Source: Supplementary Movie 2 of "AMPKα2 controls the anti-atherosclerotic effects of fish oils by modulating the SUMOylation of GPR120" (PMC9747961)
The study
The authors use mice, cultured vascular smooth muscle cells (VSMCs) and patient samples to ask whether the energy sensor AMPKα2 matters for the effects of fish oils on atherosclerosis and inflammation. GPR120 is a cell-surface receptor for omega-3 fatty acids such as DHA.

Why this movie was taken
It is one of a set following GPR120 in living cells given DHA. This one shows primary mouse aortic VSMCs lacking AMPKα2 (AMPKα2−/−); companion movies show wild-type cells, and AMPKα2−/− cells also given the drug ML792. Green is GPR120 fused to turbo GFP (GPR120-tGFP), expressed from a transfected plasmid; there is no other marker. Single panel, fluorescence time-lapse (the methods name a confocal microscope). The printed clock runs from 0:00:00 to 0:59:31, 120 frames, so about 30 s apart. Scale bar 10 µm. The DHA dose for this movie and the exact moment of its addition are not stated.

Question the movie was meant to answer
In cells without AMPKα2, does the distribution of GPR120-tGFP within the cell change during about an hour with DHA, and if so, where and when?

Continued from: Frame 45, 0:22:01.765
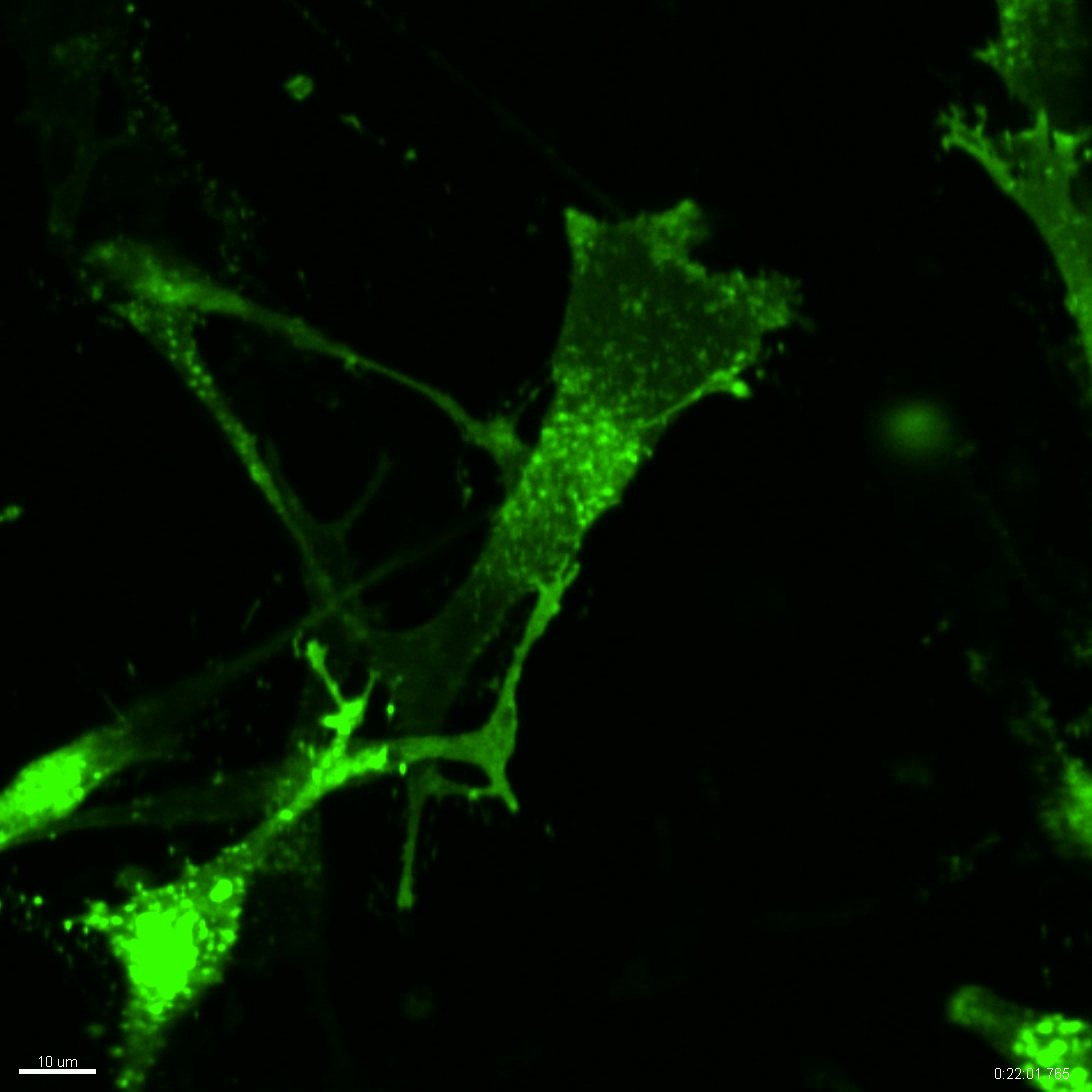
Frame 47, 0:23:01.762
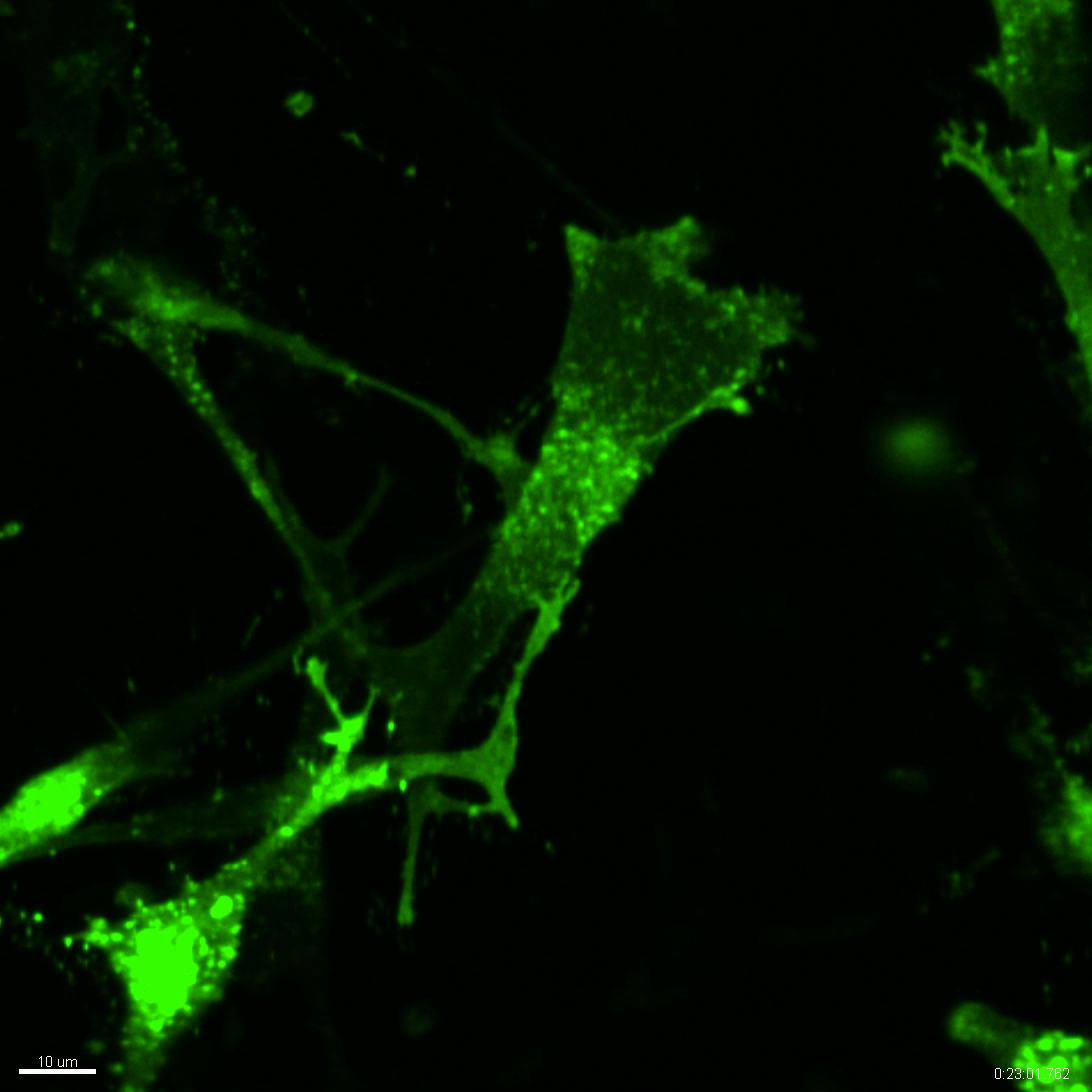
GPR120 and the structures that carry it stay put over this minute in the AMPKα2−/− cells. In the central cell, the receptor still marks the ruffled lamellar margin and the slender processes, and about nine in ten puncta hold their individual places over the lamella and cell body. The heavily loaded neighbour keeps its largest bead and the smaller ones around it in the same arrangement.

All the cells, and the attached fragments between them, shift together by about two micrometres, mostly within the second half of the minute. A step that abrupt and that uniform is a movement of the dish or stage, not crawling. The branched processes keep their shape through it, so the cells remain firmly attached.

No net internalisation is visible by twenty-three minutes, nor any carrier traffic that could be hiding a balanced cycle.

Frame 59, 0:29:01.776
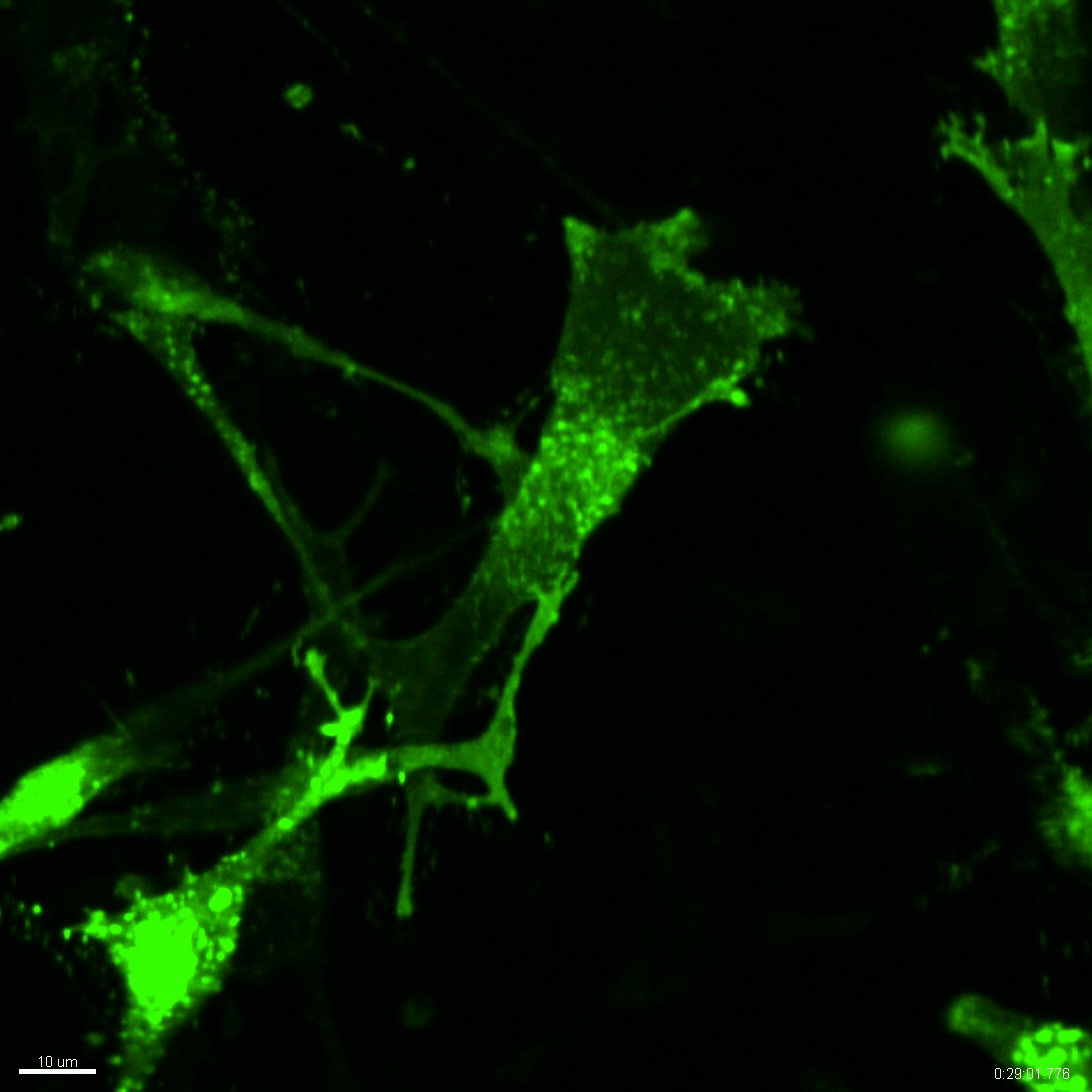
GPR120 still shows no net transfer between surface and interior in these AMPKα2−/− cells by twenty-nine minutes. In the central cell, the receptor keeps marking the ruffled lamellar margin and the slender processes, while about nine in ten puncta remain exactly where they were six minutes ago, without a new perinuclear cluster. The heavily loaded neighbour keeps its largest bead and the surrounding ones in place.

The overloaded bodies look fuller and more saturated, and the margin, processes, central body and even loose receptor-bearing debris brighten by a similar fraction of around a tenth. A change in focus or illumination explains that better than new synthesis or receptor gathering inside, and probably contributed to the earlier fade too.

The cells shift back and forth together by about a micrometre, so the movement I called drift is at least partly stage jitter. Six minutes without rearrangement of the puncta makes ordinary endosomal traffic unlikely, balanced or not.

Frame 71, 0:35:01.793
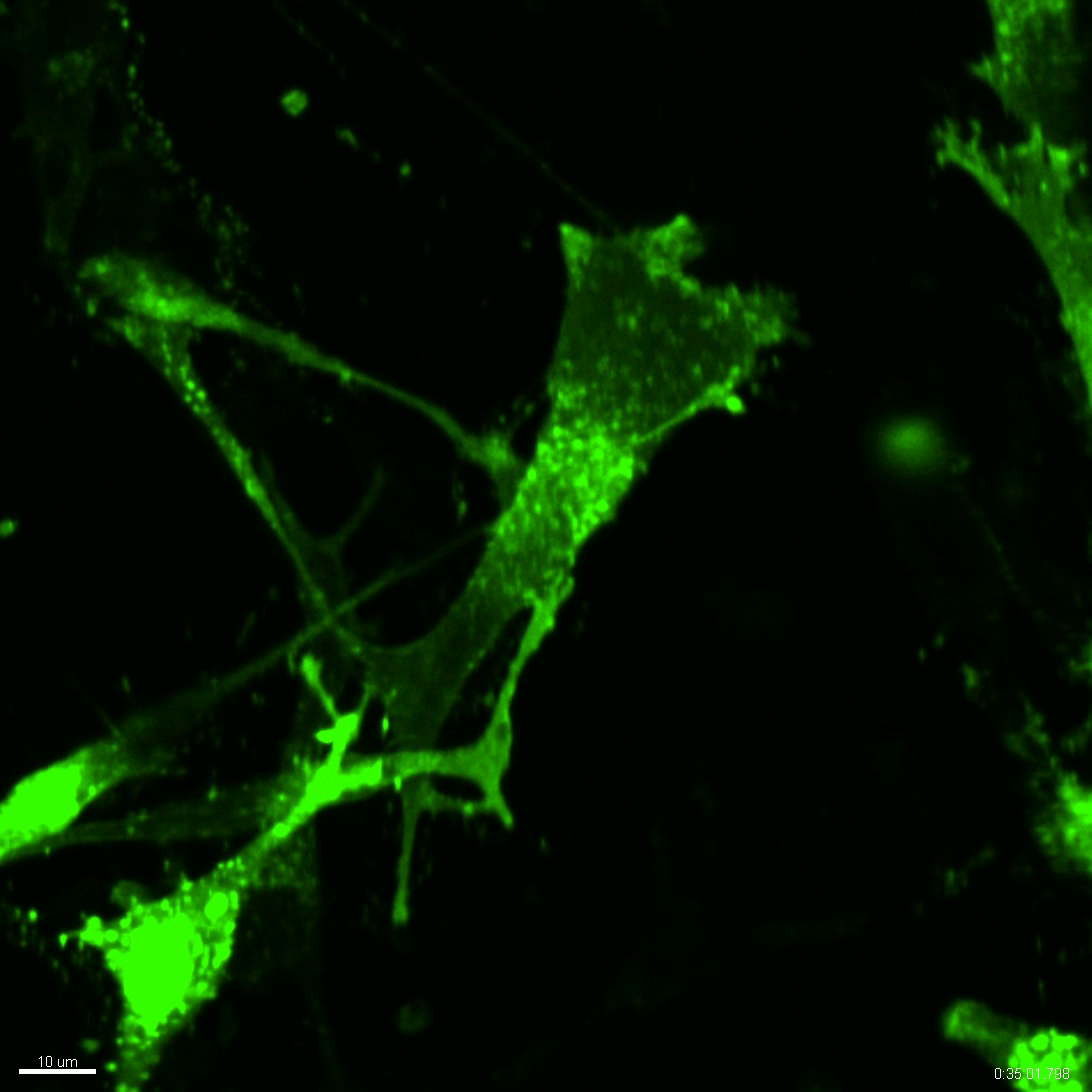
GPR120 brightens everywhere in these AMPKα2−/− cells by thirty-five minutes, without moving from surface to interior. The central cell's body gains about 15%, and its puncta look fuller, which alone could suggest delivery into endosomes or new receptor in the secretory pathway. But the lamellar margin gains just as much, and so do loose receptor-bearing debris and an out-of-focus rounded body. The rise is also uneven from one half-minute to the next. A shared change in focus or illumination is therefore the better explanation.

The puncta do not rearrange as they brighten. More than four in five in the central cell are found within about 0.3 µm of their earlier places, and the heavily loaded neighbour keeps its large beads without visible fusion or dispersal. The lamella and process tips hold their shape as the field shifts by about a micrometre. Nothing in the gain needs a biological cause in the receptor pathway.

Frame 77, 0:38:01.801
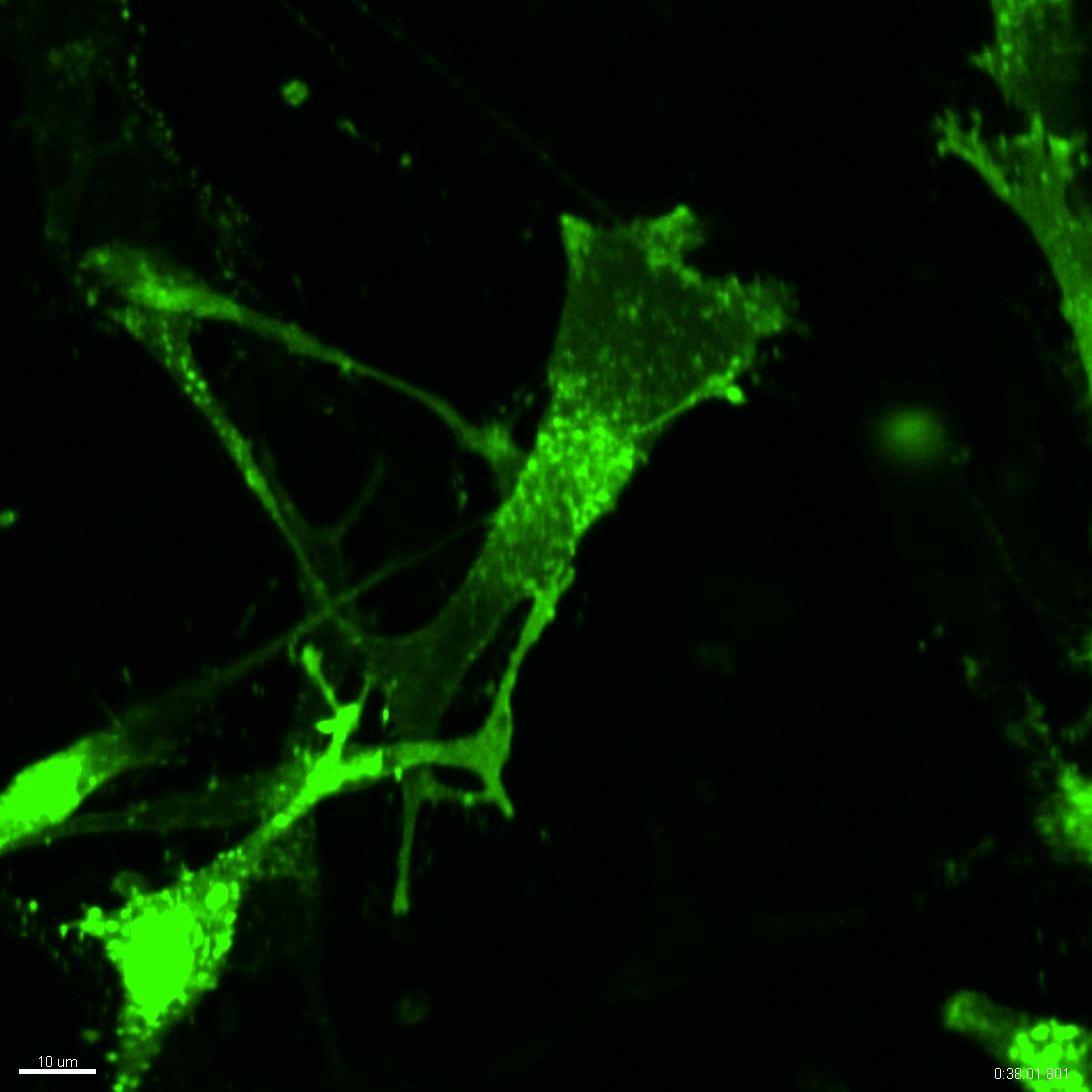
GPR120 keeps its balance between surface and interior in these AMPKα2−/− cells through thirty-eight minutes. The signal drops by nearly a tenth within the first half-minute and then recovers, in margin, body, processes and debris together. No cell-wide loss and gain of receptor would be so quick and so uniform, so this supports the focus or illumination change I suggested and argues against slow internal delivery.

About 95% of the central cell's puncta stay in their individual places, over the lamella as well as the body. The heavily loaded neighbour keeps its large beads in the same arrangement, with no fusion or dispersal. The lamella and branched processes hold their shape while cells and attached fragments shift together by just over a micrometre, again field movement rather than crawling. Receptor cycling through moving carriers, even matched in and out, should have altered the pattern of puncta, and it hasn't.

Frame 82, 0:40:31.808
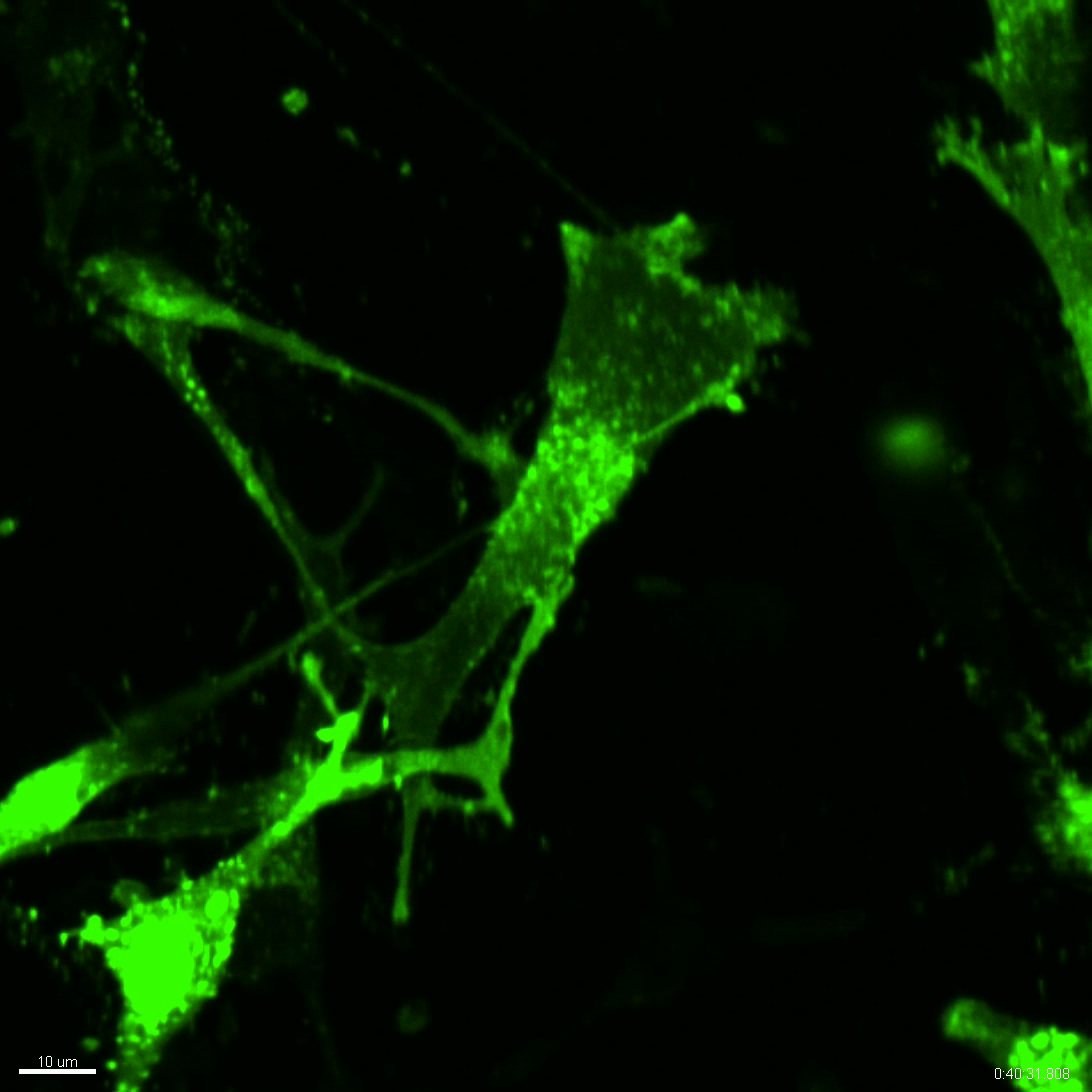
GPR120 still shows no net move from surface to interior in these AMPKα2−/− cells at forty and a half minutes. The puncta over the central cell's thicker body look slightly fuller and more merged as the body brightens by about 7%. The ruffled lamellar margin brightens by the same fraction, and the debris nearby by about as much, so there is no gain of interior over edge and no reason to invoke receptor arriving from the secretory pathway.

The puncta themselves remain in place, with nearly nine in ten recognisable at their earlier positions. The heavily loaded neighbour keeps its largest bead and those around it, and the branched processes neither extend nor retract as the whole field shifts by about a micrometre. Only a faint fragment beside the central cell travels on its own, turning as it goes, so it is probably floating material.

The cells' contents are thus stiller than the loose debris around them, which favours an arrest of traffic over balanced recycling.

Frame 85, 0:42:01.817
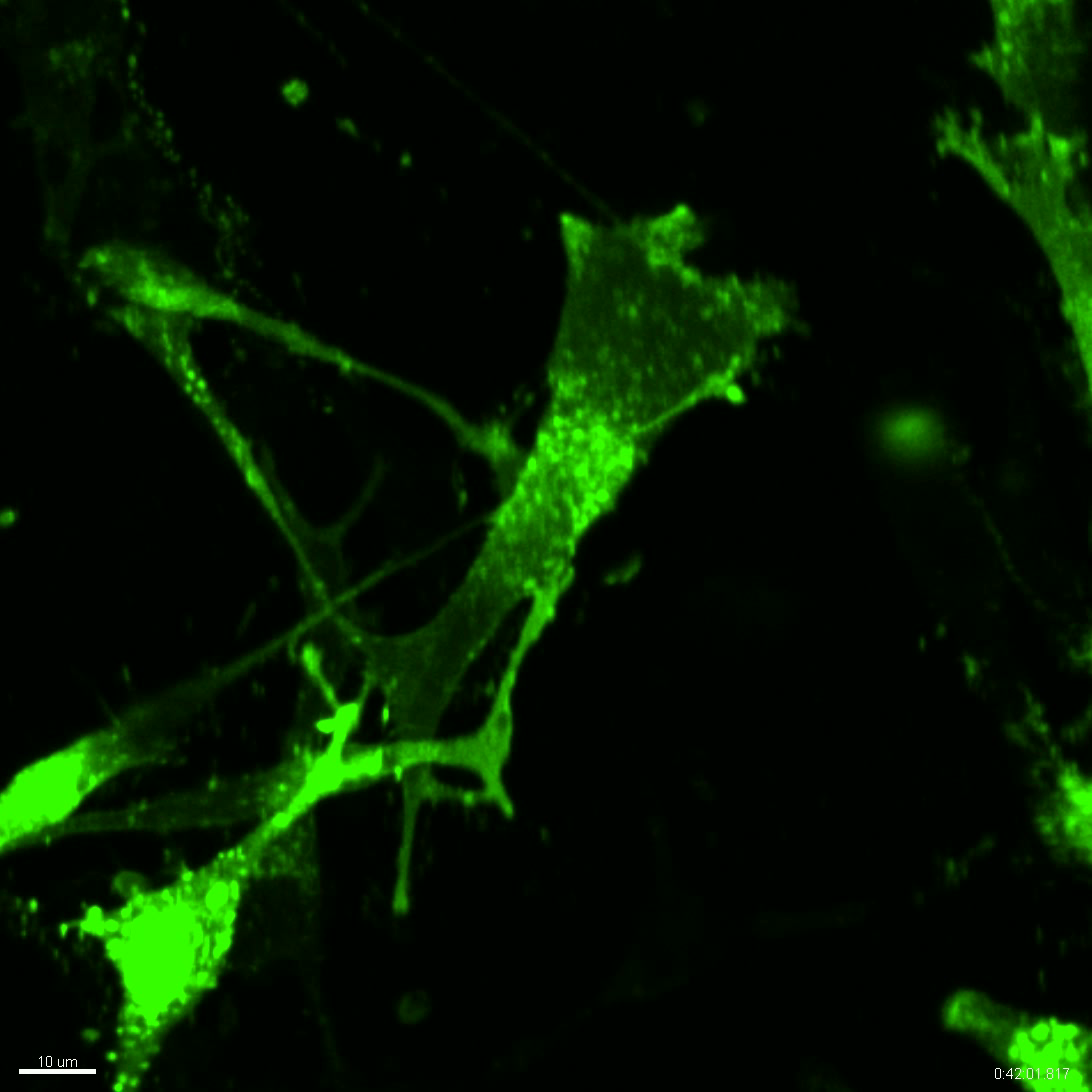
GPR120 still shows no net transfer between surface and interior in these AMPKα2−/− cells at forty-two minutes. The central cell keeps receptor along its ruffled lamellar margin and slender processes. The puncta over its thicker body are as bright and as crowded as ninety seconds ago, with close to nine in ten in the same individual places, so neither loading nor unloading of the interior is under way.

The heavily loaded neighbour again holds its largest bead and those around it in place, and the branched processes keep their tips while the attached cells shift together by just over a micrometre. The faint fragment beside the central cell instead moves closer and turns independently, so it is probably unattached material rather than a cell process. Its motion shows that the stillness belongs to the cells and isn't a frozen recording. Stationary receptor structures, rather than matched internalisation and recycling, are the simpler reading.

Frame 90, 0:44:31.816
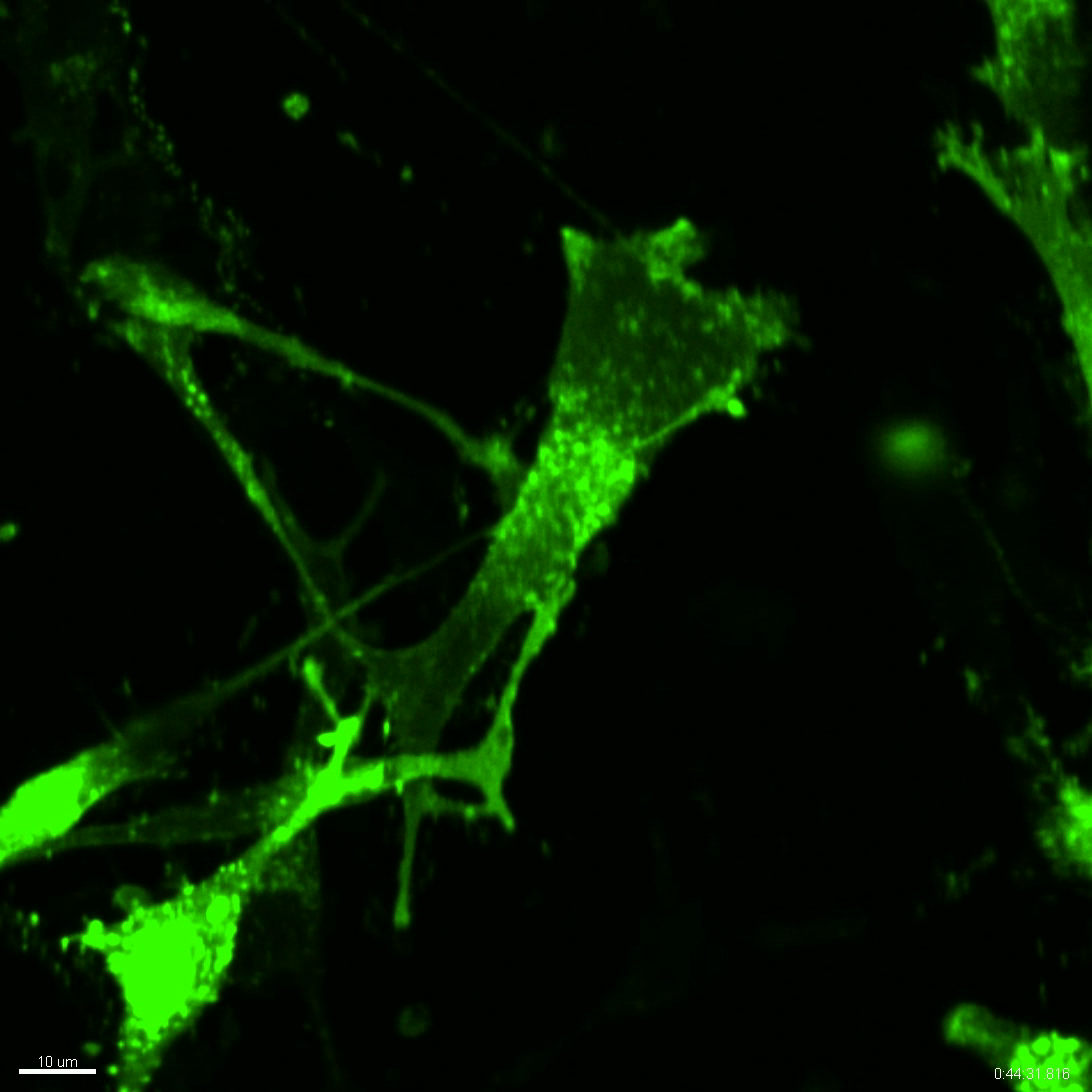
GPR120 still shows no net transfer from surface to interior in these AMPKα2−/− cells at forty-four and a half minutes. In the central cell, the receptor keeps outlining the ruffled lamellar margin and slender processes, while the puncta over the thicker body stay as crowded as before, with no new perinuclear cluster. About 85% of those resolvable keep their own places as well as their number. The heavily loaded neighbour again holds its beads in place.

The cells and most of the surrounding fragments shift together by just under two micrometres, so the field moved and the branched processes neither extended nor retracted. The faint fragment reaches the central cell's flank and keeps changing its apparent shape, which strengthens the reading that it is unattached material.

The steady pattern extends the case against slow net internalisation. It also gives no sign of the vesicle movement that matched uptake and recycling would need.

